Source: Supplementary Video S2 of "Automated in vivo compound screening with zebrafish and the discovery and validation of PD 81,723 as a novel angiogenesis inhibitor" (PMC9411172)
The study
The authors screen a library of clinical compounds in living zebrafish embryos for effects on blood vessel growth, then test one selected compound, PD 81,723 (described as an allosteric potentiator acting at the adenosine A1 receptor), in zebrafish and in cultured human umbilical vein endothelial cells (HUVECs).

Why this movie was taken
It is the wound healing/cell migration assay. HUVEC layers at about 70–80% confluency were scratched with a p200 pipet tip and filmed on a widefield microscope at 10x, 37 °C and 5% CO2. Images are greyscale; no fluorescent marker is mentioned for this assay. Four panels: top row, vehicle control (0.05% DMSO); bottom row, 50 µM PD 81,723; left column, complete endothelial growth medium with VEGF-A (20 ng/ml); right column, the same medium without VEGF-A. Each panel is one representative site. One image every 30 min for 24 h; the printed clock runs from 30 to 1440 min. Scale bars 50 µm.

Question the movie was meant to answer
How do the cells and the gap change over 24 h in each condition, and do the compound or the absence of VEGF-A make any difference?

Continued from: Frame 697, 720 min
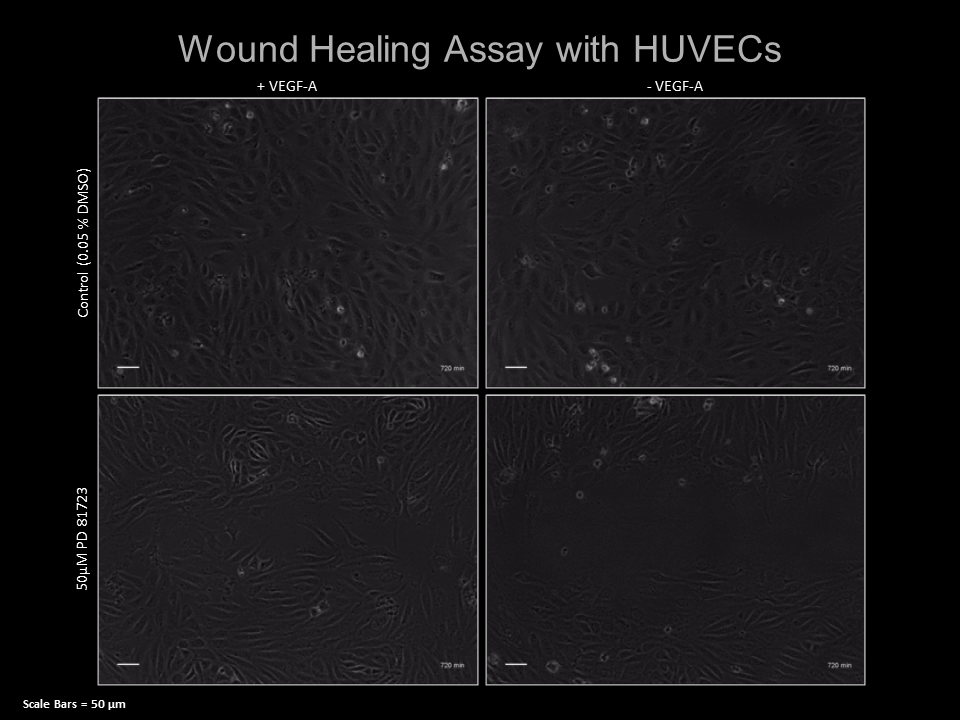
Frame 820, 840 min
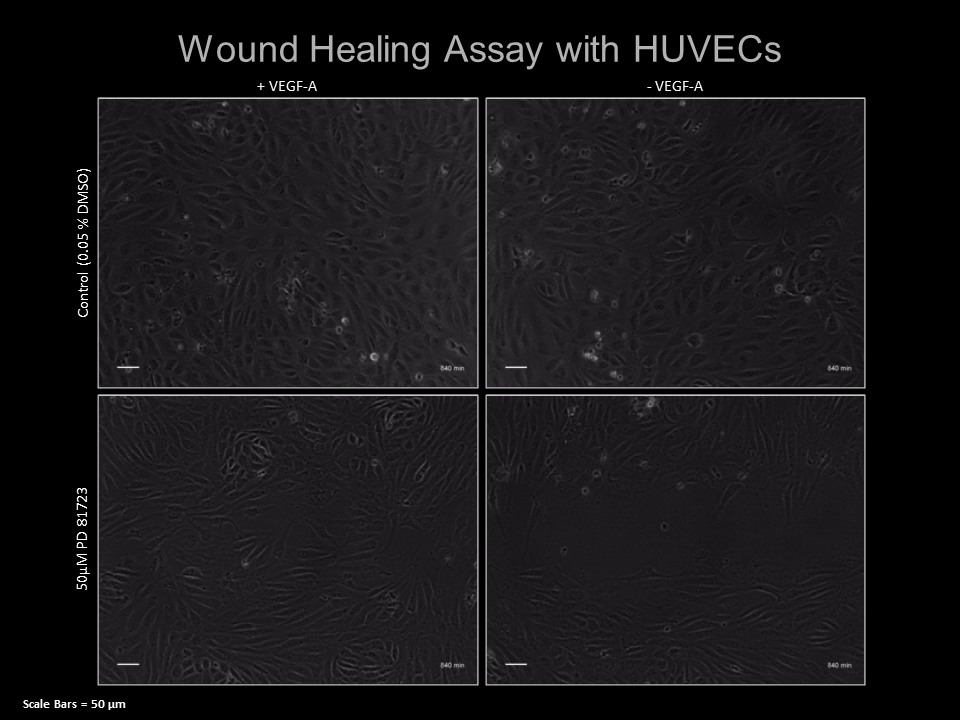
The vehicle endothelium with VEGF-A is now holding and rearranging a closed sheet. Cells shift among neighbours without a directed front, fitting crowding. In the former wound, a cell is oval and refractile at 750 min and two flat cells lie there at 780 min; another rounds at 810 min and is probably a pair by 840 min. Division therefore adds cells to the repaired sheet after closure.

Without VEGF-A, vehicle cells spread across most of their remaining strip, so added VEGF-A speeds closure here but is not essential. The bright cluster deep in the lower sheet is still round, making healthy re-spreading unlikely for those cells.

With PD 81,723 plus VEGF-A, elongated cells from both margins now span much of the gap, leaving sparse central patches. This supports delay rather than arrest. Without VEGF-A, the compound-treated gap stays wide: some upper cells point inward, while many lower cells lie along the edge, perhaps poorly polarised toward it. A cell in its lower sheet rounds by 720 min and is a pair at 750 min. All three fixed round cells stay in place, and a fourth appears mid-gap at 750 min, probably settling from the medium.

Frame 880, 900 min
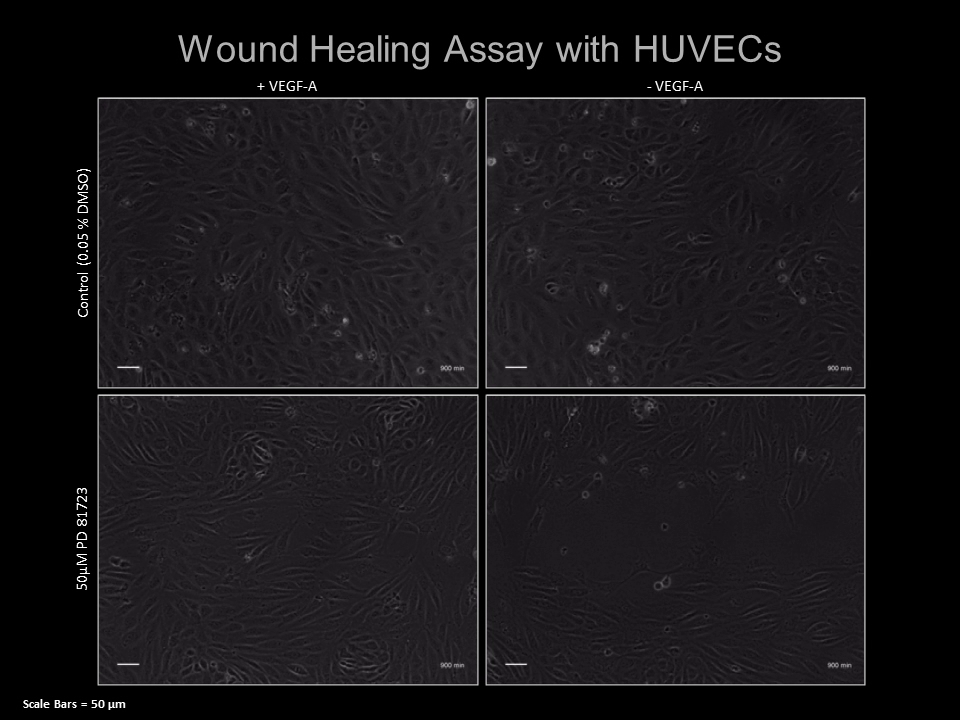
The endothelial cells are dividing even in the slowest wound. At the lower front of the compound-treated layer without VEGF-A, a cell becomes oval and refractile with a central dark bar at 870 min, then two rounded bodies lie side by side at 900 min, the order expected of mitosis. Because this follows earlier divisions in the same sheet, PD 81,723 without VEGF-A has not stopped cycling, and the wide gap would mainly reflect weak migration. The fronts creep in slowly, by about 25–30 µm together over the hour, and the round gap cells stay unspread.

With PD 81,723 plus VEGF-A, elongated cells fill more of the central patches, so delayed closure continues, and a rounded cell at 870 min in the former gap is a pair at 900 min.

Both vehicle sheets mostly rearrange in place. With VEGF-A, a dumbbell-shaped pair in the lower sheet at 840 min flattens into two cells by 870 min. The brightest round cell deep in the same sheet gives way to a few smaller, dimmer bodies; having stayed refractile since 750 min, it more likely broke up in death. A cell in the former wound contracts and turns refractile, perhaps entering mitosis.

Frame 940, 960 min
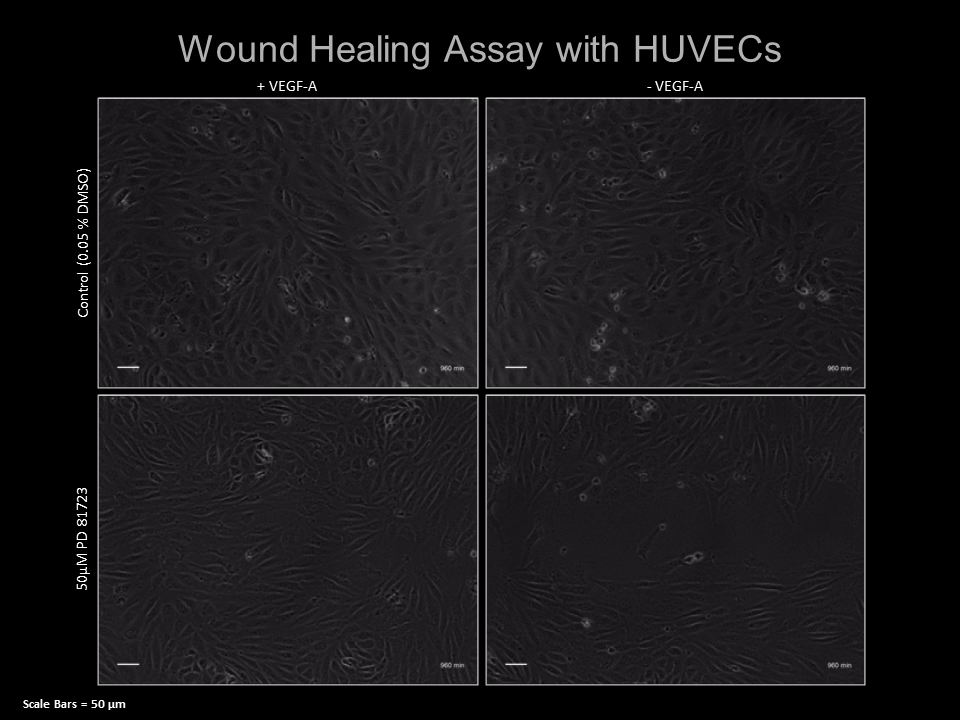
The endothelial cells are cycling even where migration is weakest. At the lower front of the compound-treated layer without VEGF-A, the pair at 900 min has flattened by 930 min into two cells lying a few tens of micrometres apart, completing a division. Nearby, a separate oval cell at 930 min becomes a pair in place by 960 min, a second division at the front. A slender cell also now reaches into this wound beside a round cell that has sat in mid-gap since 750 min. The broad fronts still only creep, closing roughly 25 µm over the hour. That favours weak collective migration over a stop in division.

In the lower vehicle sheet without VEGF-A, a rounded cell at 900 min gives way by 930 min to two narrow, parallel cells that remain flattened at 960 min, as expected of daughters re-spreading after mitosis.

With PD 81,723 plus VEGF-A, the wound is nearly filled. In the vehicle sheet with VEGF-A, the contracted cell flattens without clear daughters, weakening the mitosis reading.

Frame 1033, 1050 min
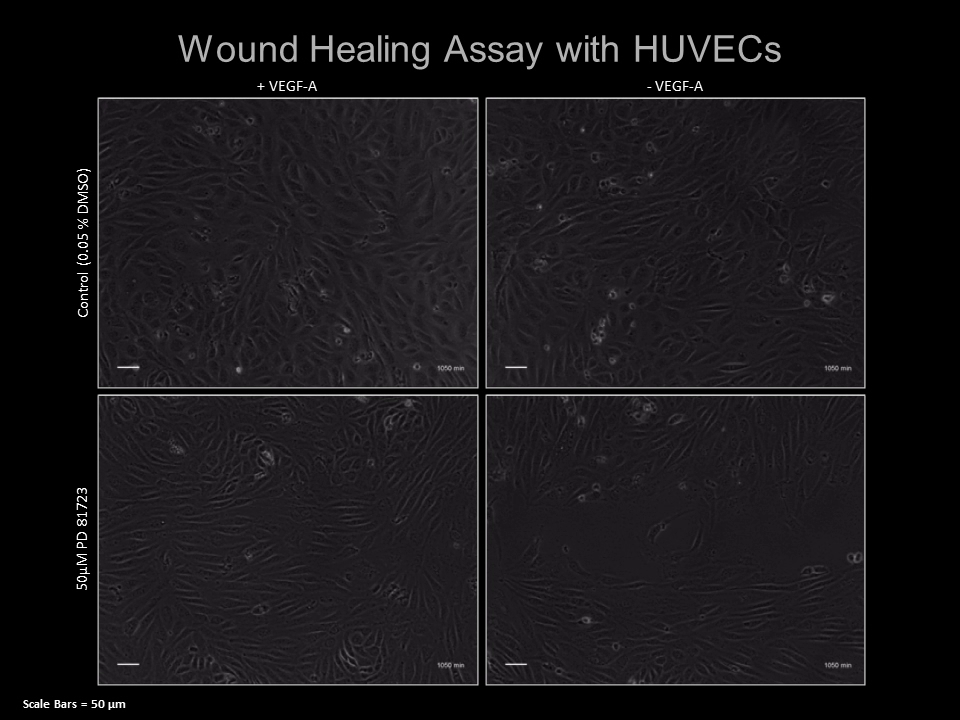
The endothelial cells in the slowest wound, PD 81,723 without VEGF-A, are still sending in individuals rather than a collective front. Beside one round cell in the gap, slender, curved cells now extend from the upper side into open space, showing that protrusion and some crawling persist while both broad margins barely shift and roughly half the starting gap stays open. The weak step there is probably sustained, coordinated advance.

Division at this front is well supported. The bright pair at 960 min has become two flattened cells on the same spot by 990 min. Two further cells along the lower front are single, refractile ovals at 1020 min and pairs at 1050 min, the same order as before. New cells are therefore being made right at the edge, yet they add little to closure within this period.

In the vehicle sheet without VEGF-A, the two parallel cells stay together and flatten further, supporting the daughter-cell reading, while the bright cluster nearby stays round.

With PD 81,723 plus VEGF-A, elongated cells now form a nearly continuous layer, so closure was delayed rather than prevented. Both vehicle sheets mainly rearrange in place.

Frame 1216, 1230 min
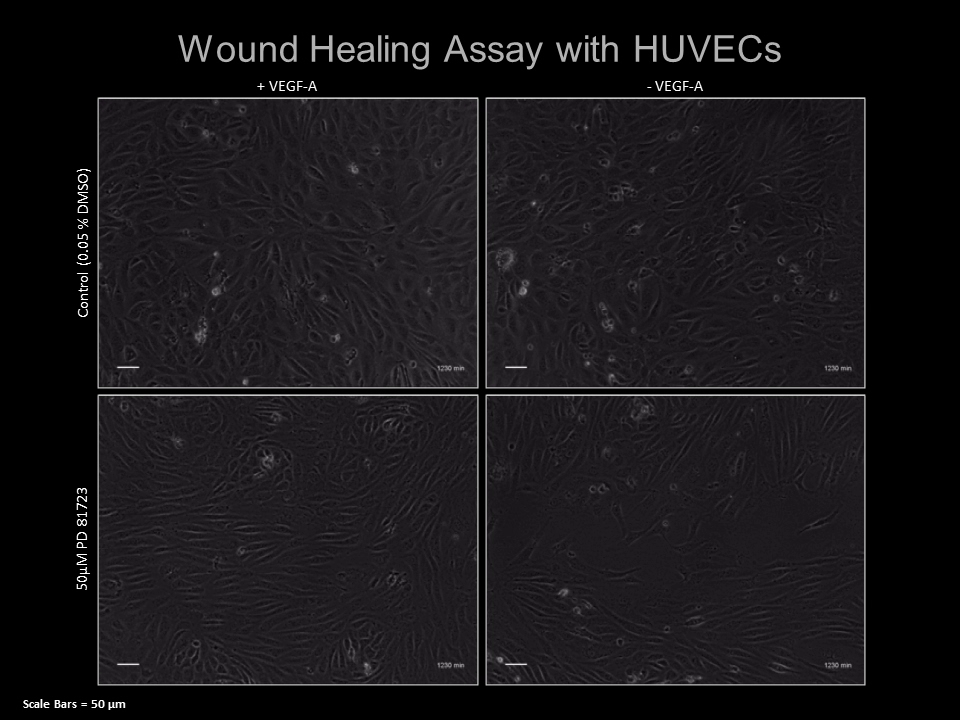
The endothelial cells in the slowest wound, PD 81,723 without VEGF-A, are now populating the gap as scattered individuals. Several spindle-shaped cells occupy its centre and one lies alone in open space further along, yet much of the substrate stays bare and no continuous front follows. The paired bodies along the lower front at 1050 min have flattened into spread cells by 1080 min, so both were divisions. Protrusion, crawling and cycling therefore persist, while coordinated advance remains weak. Death also appears here: in the lower sheet an elongated cell breaks into bright, beaded bodies at 1200 min that persist.

In the vehicle layer without VEGF-A, an unusually large, flat cell at the edge of the view contracts into a granular, refractile body between 1200 and 1230 min. Beside it, a smaller granular body at 1200 min is already compact and smooth by 1230 min. This resembles adhesion loss and blebbing death, though mitotic rounding is possible for the large cell. Two vehicle cells elsewhere in this layer divide between 1080 and 1110 min. With VEGF-A, a bright, lobed clump also forms within the lower vehicle sheet, fitting blebbing death or collected debris.

Both VEGF-A layers otherwise stay closed; compound-treated cells remain elongated and aligned locally with neighbours.

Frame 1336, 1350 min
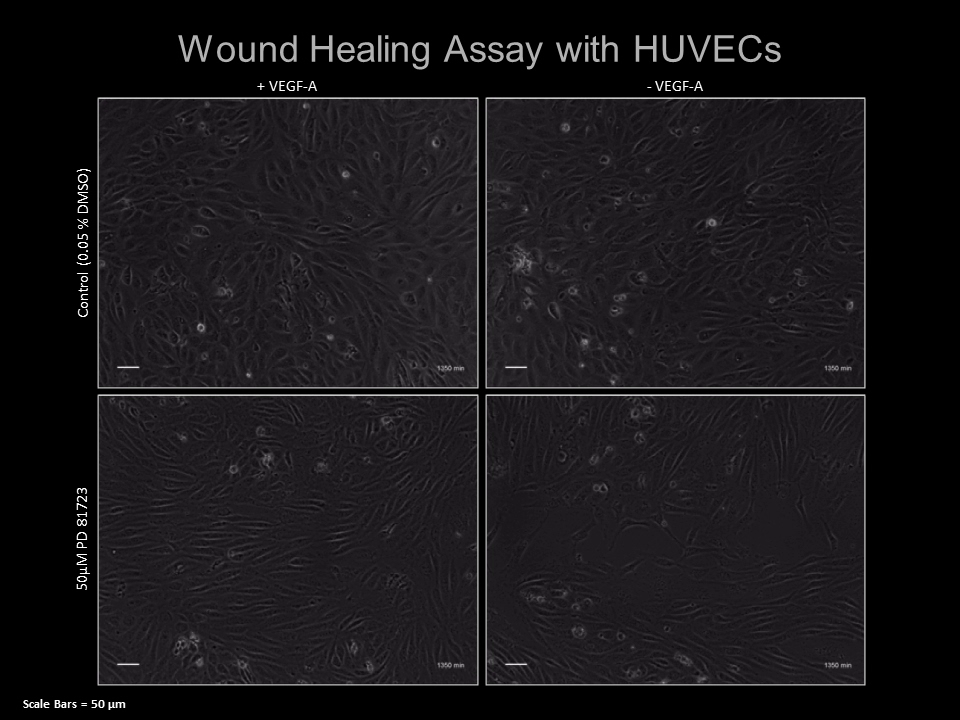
The endothelial cells now mostly maintain and turn over the layers they have built. The large contracted cell in the vehicle layer without VEGF-A is most likely dying: it tightens into a compact, bright oval by 1260 min, holds that form at 1290 min, and by 1350 min a larger, granular clump lies there, either its own rupture or a neighbour joining it. Contraction with blebbing fits apoptosis, possibly after a failed mitosis, although no death marker is used. In the vehicle layer with VEGF-A, the lobed clump condenses into a single bright sphere by 1260 min, the same blebbing-then-condensing order, which strengthens the death reading there.

In the slowest wound, PD 81,723 without VEGF-A, two more cells in the lower sheet turn granular by 1260 min and one condenses by 1320 min, so death is spreading locally. Division continues too: a cell at the upper front rounds at 1290 min, is a pair at 1320 min and two flat cells at 1350 min. A multipolar cell stretches long arms across bare substrate, and a second slender cell, which came down from the upper margin, joins the lone spindle. Individuals still spread and crawl, but much of the gap remains open. The other three layers stay essentially closed.

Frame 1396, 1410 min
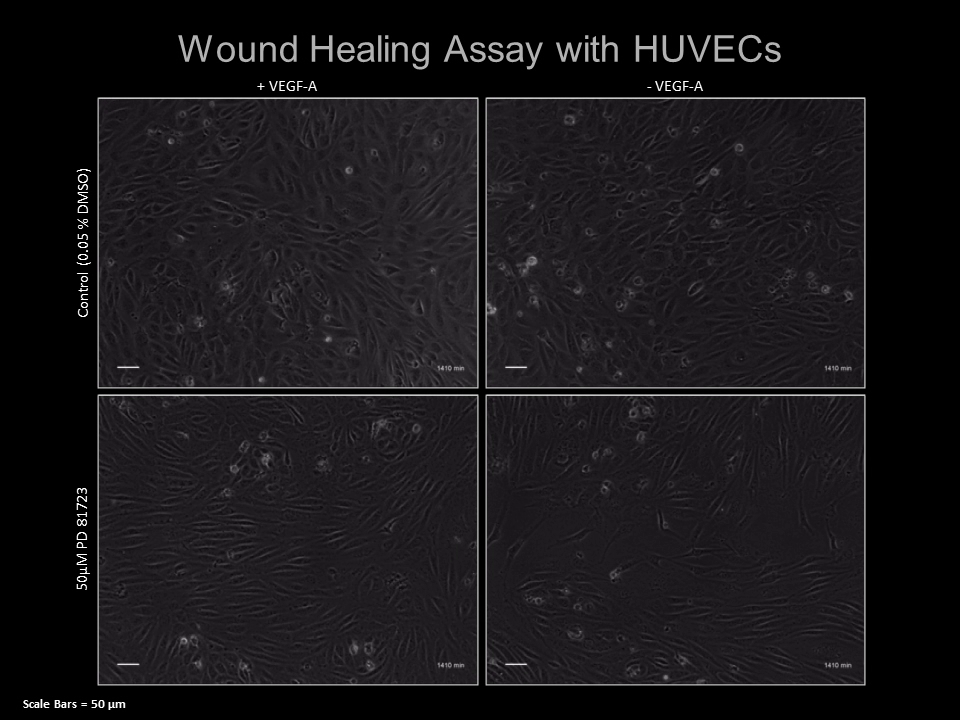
The endothelial cells are still turning over within the layers they have built. In the vehicle layer without VEGF-A, the granular clump resolves by 1380 min into a compact bright body beside a smaller granular remnant, as expected if dying cells condense and shed fragments. In the vehicle layer with VEGF-A, the sphere that condensed at 1260 min deep in the lower sheet becomes lobed and granular by 1380 min and stays so. Late breakdown of an already dying cell would explain this, so some cells die despite added VEGF-A.

In the slowest wound, PD 81,723 without VEGF-A, the multipolar cell still spans bare substrate with one long arm at 1380 min, but by 1410 min it is a short, refractile spindle with a shorter tail. Arm retraction would explain this, meaning that its broad protrusion produced little lasting advance. In the lower gap, a bright, granular body with a trailing process appears at 1410 min, more like a cell rounding up or blebbing than one migrating. The two slender cells further along barely move and bare substrate persists. The other three layers stay closed, only rearranging.

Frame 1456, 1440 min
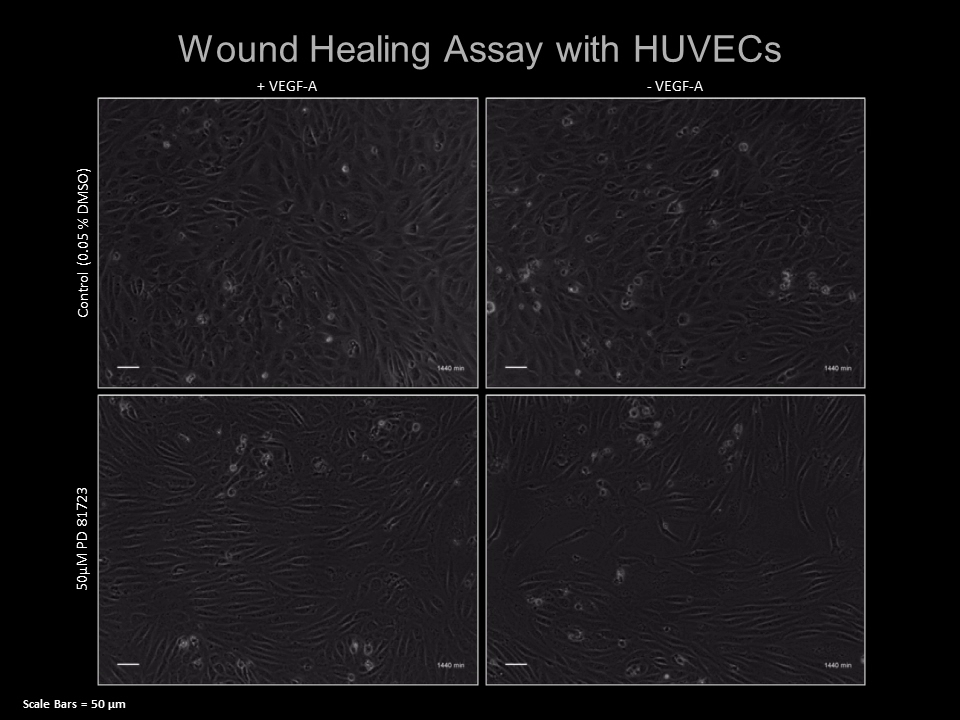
The endothelial cells finish the 24 h much as they were half an hour earlier. Both vehicle layers and the PD 81,723 layer with VEGF-A remain closed sheets, while compound-treated cells without VEGF-A still leave bare substrate between scattered individuals, roughly a third of the starting gap. There, the short spindle in the gap stays narrow and barely advances. A small group of rounded bodies appears in the upper sheet, too abruptly to separate drift from local rounding or death. In the vehicle layer with VEGF-A, the lobed, granular cell persists, supporting death over division.

Across the movie, lacking VEGF-A slows closure, PD 81,723 slows it to a similar degree despite VEGF-A, and only the combination leaves the wound open. The compound layer with VEGF-A closed later despite the narrowest starting gap, so unequal starts do not explain its delay. Divisions in both compound layers make a block of cycling unlikely, though its rate could differ. Dampened motility signalling is the likelier route, but A1 need not be the cause: in choroidal endothelial cells, A1 signalling supports agonist-driven migration (PMC12785545). Toxicity or off-target effects at 50 µM remain possible, and each condition is one site.

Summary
Scratching removed neighbours from one side of the margin endothelial cells, which then polarised, protruded and crawled into the free space with followers behind. Movement was slight until about 90 min and evident by 210 min. With VEGF-A, vehicle leaders advanced through 300–480 min, fronts began meeting near 570 min, and little open substrate remained by 720 min. Without VEGF-A, vehicle cells crossed most of their gap by 840 min. With PD 81,723 plus VEGF-A, cells still protruded and made a nearly continuous layer by about 1050 min. From 90 to 570 min these gaps narrowed by about 32, 22 and 21 µm/h.

With compound and no VEGF-A, closure was slowest, about 8 µm/h over the same period. The fronts crept without stopping, roughly halving the gap by 1050 min (about 390 to 200 µm). Scattered cells then entered, leaving about a third of it bare at 1440 min.

Cells divided in all four layers, including both compound layers: a flat cell rounds, becomes a pair and re-spreads as two within 30–60 min. Other cells turned granular and condensed into bright bodies that never re-spread, probably deaths. Signalling, junctions, adhesions and death markers were unlabelled, so mechanism is inferred.

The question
The movie answers partly. At these sites, lacking VEGF-A or adding PD 81,723 each slows closure by about a third: by 480 min, vehicle with VEGF-A has closed roughly 65% of its starting gap, either single change 35–45%, and the combination about 15%. The compound with VEGF-A also finishes late despite a narrower start. Only the combination is still open at 1440 min. VEGF-A is therefore not essential here, and the compound slows rather than blocks migration. Visible divisions in both compound layers mean closure did not fail because cycling stopped, though division rates were not compared. One site per condition gives no measure of variation, and the movie cannot separate A1 signalling from toxicity or off-target effects. In choroidal endothelial cells A1 supports agonist-driven migration (PMC12785545), so slowing through A1-Gi should not be assumed.

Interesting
Without VEGF-A, compound-treated cells below the wound lie almost parallel to its edge from 360 min onward, while those above point toward the gap, yet neither front advances well. Vehicle cells below the wound with VEGF-A point into it. Poor polarisation may hinder the lower front but cannot explain the upper one; vehicle cells without VEGF-A also lie partly along the edge, so this is not specific to the compound. I am confident of the alignment, unsure of its cause. Measure cell orientation and Golgi position, with and without an A1 antagonist or knockdown.

With compound plus VEGF-A, curved cells form compact whorls within the sheet (from about 480 min), and rounded or granular cells gather around them by 1320–1440 min. Whorls might mark crowding where cells extrude. The whorls are clear, the link to rounding is weak. Track cells with nuclear, VE-cadherin and caspase-3 reporters.

About a dozen cells in the vehicle layer without VEGF-A turn bright almost together at 180–210 min, granular first and compact by 240 min, then shrink and dim while carried along by the sheet. Blebbing death, perhaps from lost survival signalling, fits best; a shower of dying cells landing there is possible. Why only one patch is affected is unknown. Add a live death dye, wash the wells, restore VEGF-A and count replicate sites.

